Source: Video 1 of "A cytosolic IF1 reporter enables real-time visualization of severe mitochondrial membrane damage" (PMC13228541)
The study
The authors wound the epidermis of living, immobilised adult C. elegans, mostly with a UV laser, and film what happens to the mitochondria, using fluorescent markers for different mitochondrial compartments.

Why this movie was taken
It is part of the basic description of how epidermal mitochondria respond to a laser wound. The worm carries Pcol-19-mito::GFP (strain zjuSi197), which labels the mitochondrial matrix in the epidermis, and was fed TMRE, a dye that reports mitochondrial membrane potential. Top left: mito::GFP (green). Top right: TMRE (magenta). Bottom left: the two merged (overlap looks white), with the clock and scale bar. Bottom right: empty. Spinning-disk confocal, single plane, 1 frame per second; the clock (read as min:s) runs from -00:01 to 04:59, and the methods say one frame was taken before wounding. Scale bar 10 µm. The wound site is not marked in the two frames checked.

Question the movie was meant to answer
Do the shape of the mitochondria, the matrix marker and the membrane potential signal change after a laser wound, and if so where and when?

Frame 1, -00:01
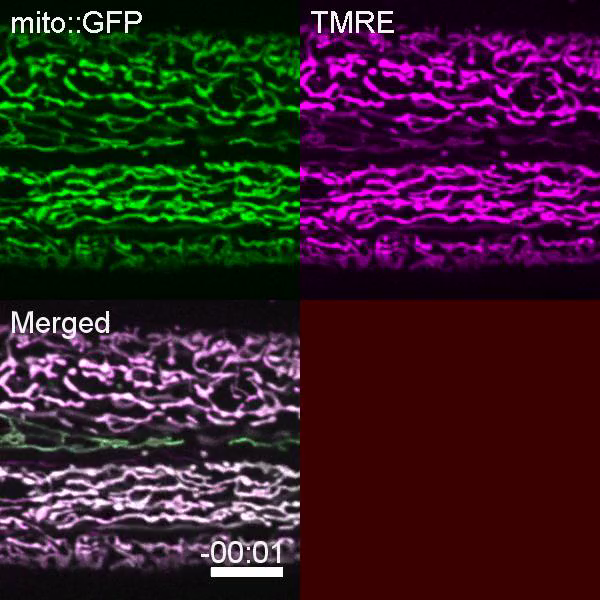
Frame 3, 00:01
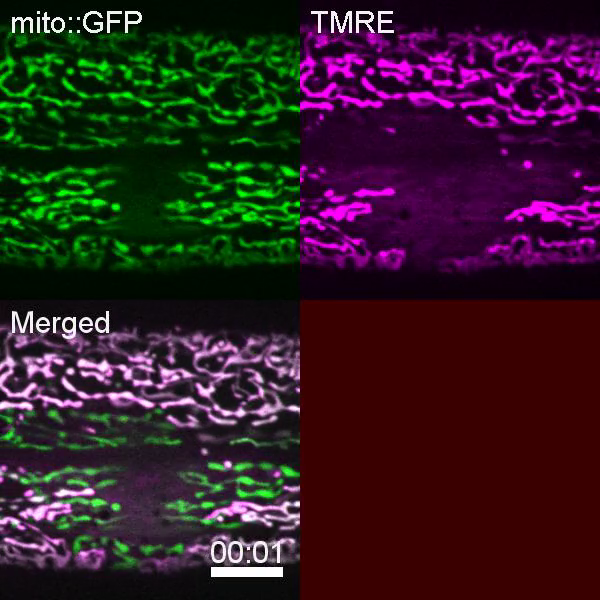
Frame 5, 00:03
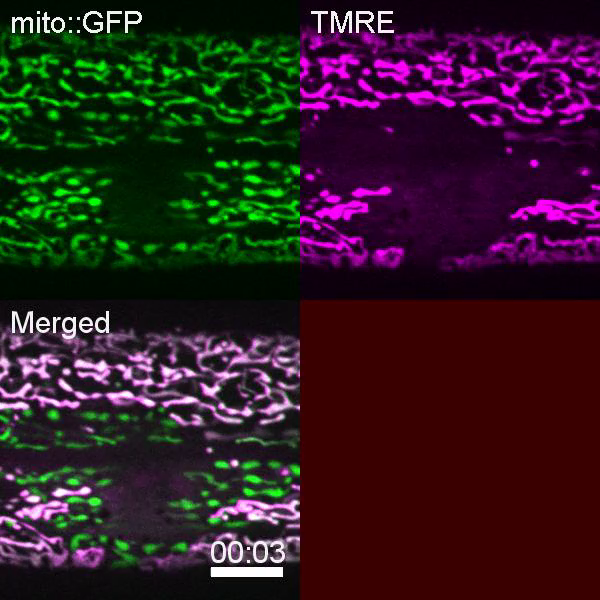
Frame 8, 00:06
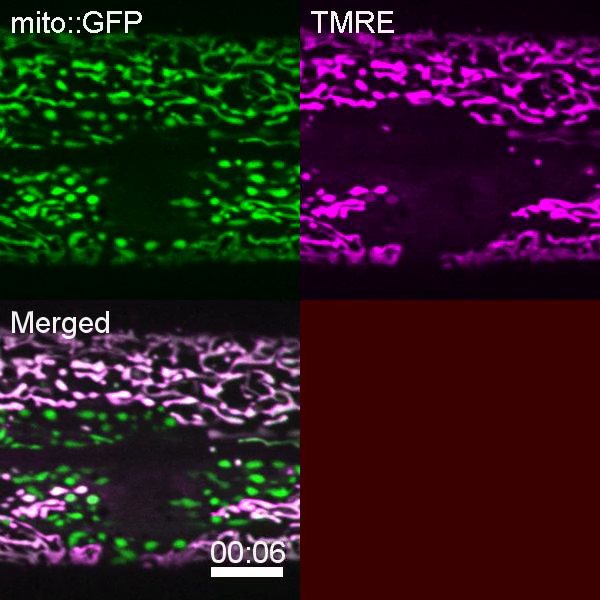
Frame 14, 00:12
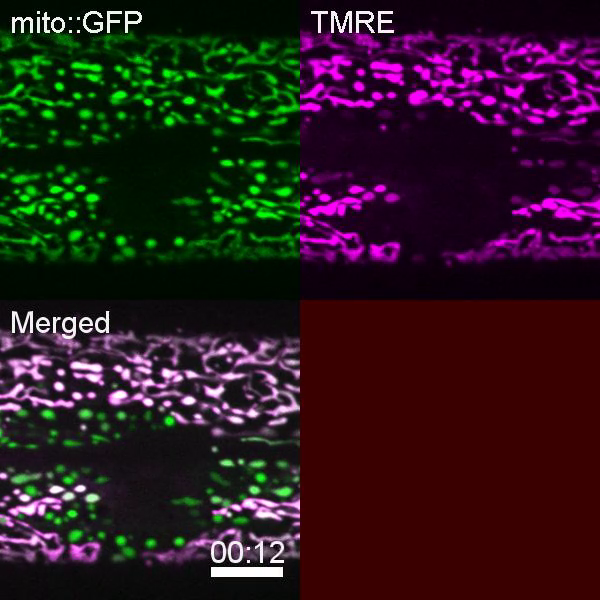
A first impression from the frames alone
Near-instant depolarisation is all-or-none per mitochondrion, with sharply bounded blank and energised tubules side by side. Seen: by 00:01 many GFP-retaining tubules have no TMRE, while tubules a micrometre or two away in the same syncytial cytoplasm keep strong TMRE, and the boundary barely moves over the next seconds. Inference: a diffusing cytosolic signal alone should grade with distance. A mosaic fits mitochondria that are electrically continuous units, each lost if any part of its length was hit. The pre-wound frame could test this, because tubules crossing the future gap should be the ones that fail. An organelle-specific permeability threshold is the alternative. If the first idea holds, a long tubular network is a liability at a wound and rapid fragmentation could limit the loss.

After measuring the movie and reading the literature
A wound de-energises some mitochondria, sparing close neighbours
Within about two seconds of one laser wound in worm skin, some thread-like mitochondria lost their electrical charge while others a micrometre or two away kept theirs; a single-thread injury in another movie suggests that a connected thread fails as one unit, but this could not be shown in the large wound.

The test that this idea most needs came out against it in the large wound. Connectivity to the gap did not predict which mitochondria lost charge (AUC 0.38-0.46), while distance scored 0.79 and a fitted ellipse 0.91; all 42 shifted or flipped networks did at least as well. That is one wound, one plane, with many touching tubules that segmentation joins.

What is seen is firm. Within one to two seconds, mitochondria that keep their matrix marker fall into two classes: 635 of 1,114 ridge pixels blank, 447 energised, 32 intermediate. The median energised pixel lies 1.4 µm from a blank one, and dye between the tubules rises as they empty, so bleaching is unlikely. The stated location is wrong: energised tubules begin about 3 µm from the lost-GFP region and blank ones reach 12-14 µm. The boundary holds for a few seconds; the right side then fades over about two minutes and recovers, and 3 of 3 blank patches recharge to 0.78-0.89.

The support for unit-by-unit collapse is Video 7. In this single event, one targeted tubule lost its dye while neighbours kept theirs, and continuity separated lost from kept pixels with AUC 0.98-0.99 against 0.62-0.68 for distance. I chose the seeds knowing the fate, and two of seven hand-placed points on or near the tubule kept signal. In Video 1, 79-90% of branch-free segments share one fate, but whether same-segment pairs agree better than matched pairs depends on the ridge threshold. Eye tracing favours continuity but was not blind, and a strip separated in-plane from the gap also went blank. I put unit-by-unit collapse at about 60%, with a spatial damage field the main rival and a probable contributor. Video 6 shows slow, graded loss too, so all-or-none loss is not general.

The paper's Fig 1A contains the mosaic and Fig 5 shows recovery and single-tubule ablation, used to validate a damage reporter. Fig 2C was not opened. Whole connected networks depolarising up to 18 µm from a hit are already reported in cultured cells, and the 'power cable' view is disputed. What remains new is the tissue and the wound.

A weaker lead: left of the gap, blank tubules keep most of their matrix GFP nearly to the edge, but the right edge is graded. A pre-wound z-stack, faster frames, blind tracing, and TMRE in fzo-1 and drp-1 worms would decide these points.

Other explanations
1. Spatial damage field (pressure, heat, or a steep Ca2+/ROS zone), about 25% alone and probably contributing. For: ellipse AUC 0.91, distance 0.79; the strip at y 112-150 goes blank across an in-plane dark band from the gap. Against: energised tubules about 3 µm from the gap with blank ones beyond 12 µm; Video 7. 2. Per-organelle threshold such as a permeability transition, about 12%: also gives two peaks; slow reversible losses in Video 6 a2 and on the right of Video 1 show a second process. Not tested. 3. Bleaching, under 3%: interstitial dye rises and loss reaches the field edge. 4. Drift or focus, under 2% for frames 2-3: GFP correlation outside the gap 0.93-0.98; by frame 5 it is 0.75-0.83, so later area changes are less secure.

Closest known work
Nearest, opened: PMC5404225: in TMRE-stained cultured cells, irradiating one connected cluster depolarised all connected mitochondria at once, up to 18 µm away. Same phenomenon and inference; what is left as new here is only a wounded living syncytial epidermis. PMC6856616 (opened) describes the 1988 laser 'power cable' work and argues instead for semi-independent cristae; 1 s frames cannot separate the two. PMC2115217 (Amchenkova 1988): not available. PMC4178183: search result only. PMC7044169: keyword search only, no TMRE match. PMC13655164: keyword passages, wound-induced mitochondrial Ca2+ in the same tissue, no mosaic in what I read.

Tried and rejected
Connectivity to the gap in Video 1 by bottleneck (three maps, AUC 0.38-0.46) and geodesic distance (0.75-0.77, no better than straight distance 0.79), with 42 nulls: no support. Connected components at seven thresholds: direction depends on threshold. Same-segment concordance: direction depends on threshold. The bottleneck measure works in Video 7, so its failure in Video 1 reflects either merged contacts in one dense plane or a real spatial field; I cannot tell which. Not run: continuity in Video 2; blind tracing; a pre-wound z-stack; TMRE in fzo-1 or drp-1 worms (no data).

